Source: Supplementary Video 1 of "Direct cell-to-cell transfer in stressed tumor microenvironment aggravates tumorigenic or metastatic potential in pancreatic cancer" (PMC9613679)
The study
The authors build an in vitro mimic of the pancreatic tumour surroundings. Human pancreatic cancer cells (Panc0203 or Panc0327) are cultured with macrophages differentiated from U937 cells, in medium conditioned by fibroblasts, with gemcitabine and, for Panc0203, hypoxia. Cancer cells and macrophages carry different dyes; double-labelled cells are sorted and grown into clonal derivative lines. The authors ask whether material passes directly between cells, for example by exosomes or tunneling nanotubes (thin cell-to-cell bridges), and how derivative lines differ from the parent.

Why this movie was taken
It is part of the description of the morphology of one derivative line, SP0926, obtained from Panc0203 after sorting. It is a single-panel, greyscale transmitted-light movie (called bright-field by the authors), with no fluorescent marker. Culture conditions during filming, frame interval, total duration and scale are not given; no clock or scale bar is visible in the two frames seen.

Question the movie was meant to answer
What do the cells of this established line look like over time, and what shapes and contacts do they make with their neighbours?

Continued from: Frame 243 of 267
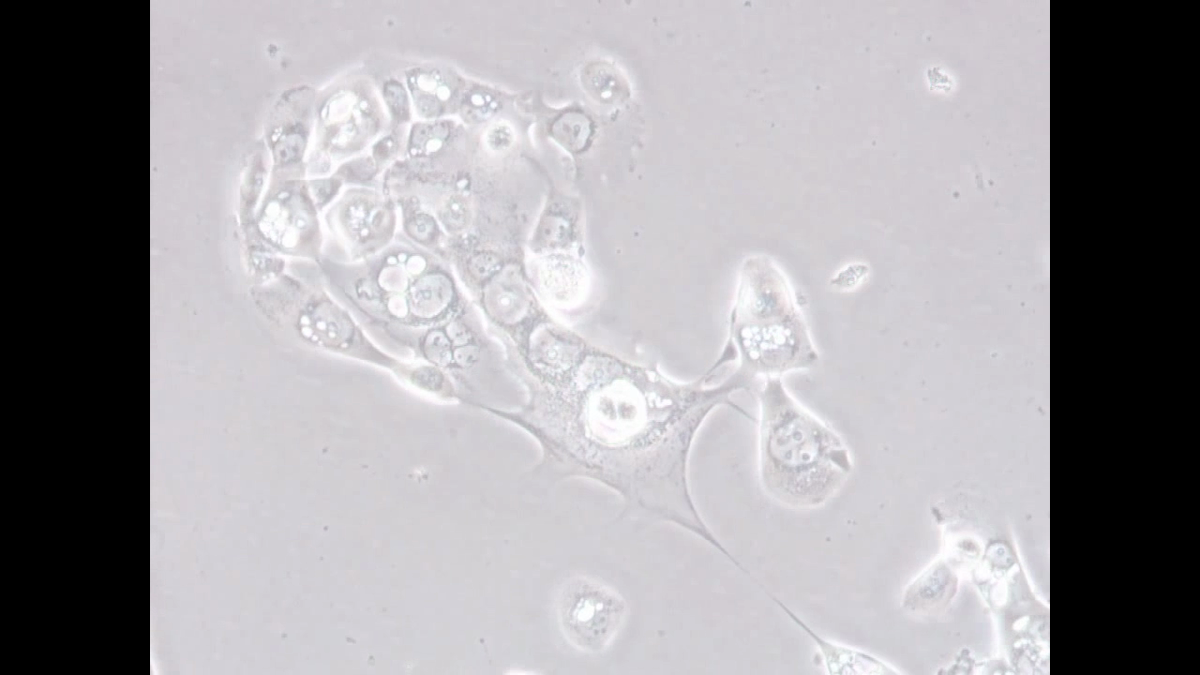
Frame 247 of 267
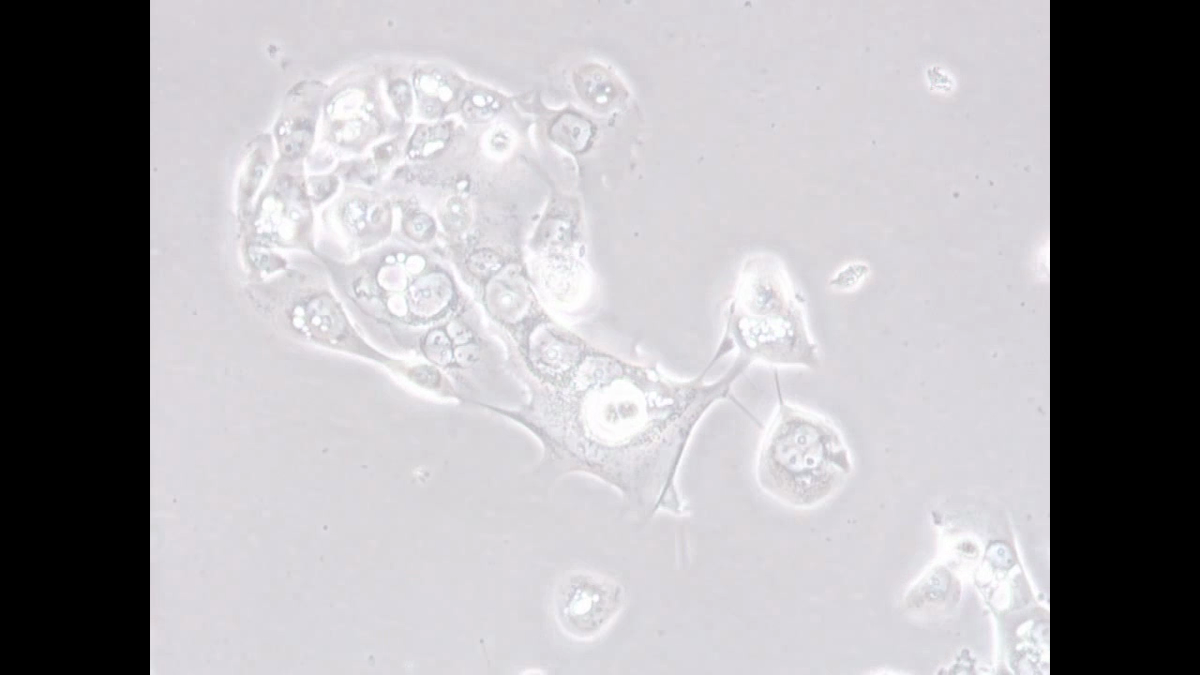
The long tether between SP0926's giant cell and the departing vesicle-filled cell fails abruptly, showing that it carried real tension. In the last step, the giant cell's drawn-out corner recoils into a short, ragged stub and its concave edge straightens. The departing cell leaves view in that same step, probably springing back as well. Faint paired streaks near the stub could be remnants of the tether or drifting debris.

The trio's lower cell separates more gradually: its broad neck narrows to a thread by mid-interval, then lengthens as its body rounds. This repeats the route from broad contact to thin bridge by stretching, which is one recognised way nanotubes form elsewhere (PMC13237313), although continuity is not shown here. A second thread still reaches the giant cell; no transfer is visible.

In the main cluster, the granular cell's crisp polygonal border softens late, so that tightening was reversible. The lodged pair and grouped nuclei hold their places, suggesting that the recoil stayed local to the giant cell's free corner.

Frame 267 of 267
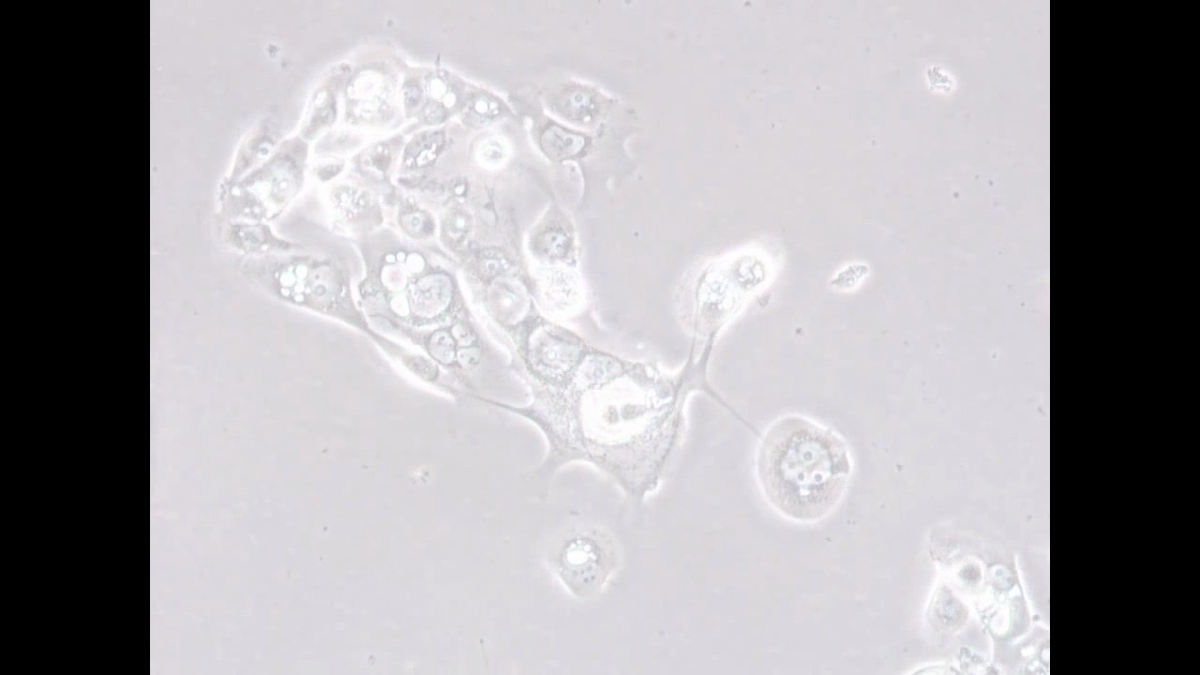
SP0926's stretched links fail one by one while their owners round up. The trio's lower cell loses its thread to the middle cell within the first three frames, but the thread to the giant cell holds to the end as the body becomes a smooth dome. Between frames 254 and 257 the remaining pair abruptly releases its pointed corner and contracts into a bright oval, probably by adhesion loss and actomyosin recoil. It then moves away, drawing its two stalks to the giant cell longer and closer together.

The main cluster reverses its compaction: upper and outer-flank cells push outward and its domed edge becomes angular. The lone oval cell and chain's end cell flatten together behind a ragged lamella, and the bright inner-flank cell dims and respreads undivided, making mitosis unlikely.

The giant cell's nuclei stay grouped beside the lodged pair, which still shows two dark centres in one halo and has not respread or left. Across the movie, the bridges followed mostly arose by stretching of existing contacts; without markers, open continuity and transfer remain untested.

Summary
SP0926 cells balance actin-driven spreading and adhesion against what is probably actomyosin contraction, so contacts repeatedly form, stretch and fail. Times are frame numbers because the interval is unknown. Between 1 and 35, scattered small cells gathered beside a multinucleate giant cell, one bright cell probably divided (split by 3), and a small neighbour's nucleus moved in among the giant cell's granules (about 20–33). That neighbour rounded up at 72–73 and probably divided in place at about 137–142. By 60, a vacuole-rich cell had joined its group, trailing a strand that thinned by 75 and was gone by 82. From 58 the giant cell's margin withdrew from the droplet-ringed pair, and up to 136 neighbours bridged and partly closed the gaps. A lower cell contracted (124–125), respread to touch the giant cell's cord (136), then crawled off on a lengthening tether (171–246). The tether failed in one step (246–247) with visible recoil. The main cluster spread (171–197), compacted (225–243), then spread again by 267. In the trio, one thread broke soon after 247, and the remaining pair contracted at 254–257 on its stalks.

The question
The movie answers this partly. It shows that the line is heterogeneous: small polygonal cells with tight borders, broadly spread solitary cells, vacuole-rich cells and a multinucleate giant cell (1, 75, 136). Individual cells switch reversibly between flat, teardrop and rounded forms (124–136, 197–267). Contacts range from straight, probably junctional borders to lamellar overlaps and thin bridges. The authors' caption calls this spontaneous nanotube formation. The bridges followed mostly formed by stretching of broader contacts as cells moved apart, one of the two recognised routes to nanotubes (PMC13237313), so that reading is possible. The movie does not test what defines a nanotube: an actin core, lift from the dish and open continuity. Transfer, macrophage-derived content and differences from parental Panc0203 cannot be judged.

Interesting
1. The body that looks like a fifth nucleus in the giant cell (44–72) is a separate small cell, followed from frame 1. It overlapped the giant cell by about 33, lost its nuclear outline at 72–73, stayed round for about 60 frames and split at 137–142; the two dark centres share a wide halo to the end. Confidence is high that it was a separate cell, moderate for division, low to moderate for enclosure. Cell-in-cell structures occur in pancreatic cancer (PMC7452867), and inner cells can enter mitosis (PMC7563411). In mitosis-driven entry, cells go in during or just after division (PMC5505699); here overlap came first. A dying, fragmenting cell or one lying on top remain alternatives. Confocal stacks with membrane, DNA and LAMP1 labels would distinguish these.

2. The giant cell keeps about four grouped nuclei of its own, though the lodged pair hides part of them late. A neighbour keeps a three-part nuclear clump (36–267). Multinucleation is likely in the giant cell, less certain in the neighbour, and its origin is unknown. Long tracking with nuclear reporters and two-colour mixing would separate failed cytokinesis from fusion; genotyping could seek U937 DNA.

3. Stretched tethers bear tension, with high confidence for the one that recoiled at 247. Whether they also carry material is unknown. Laser cutting, actin and tubulin labels, and photoactivated cytoplasmic dye would test both.

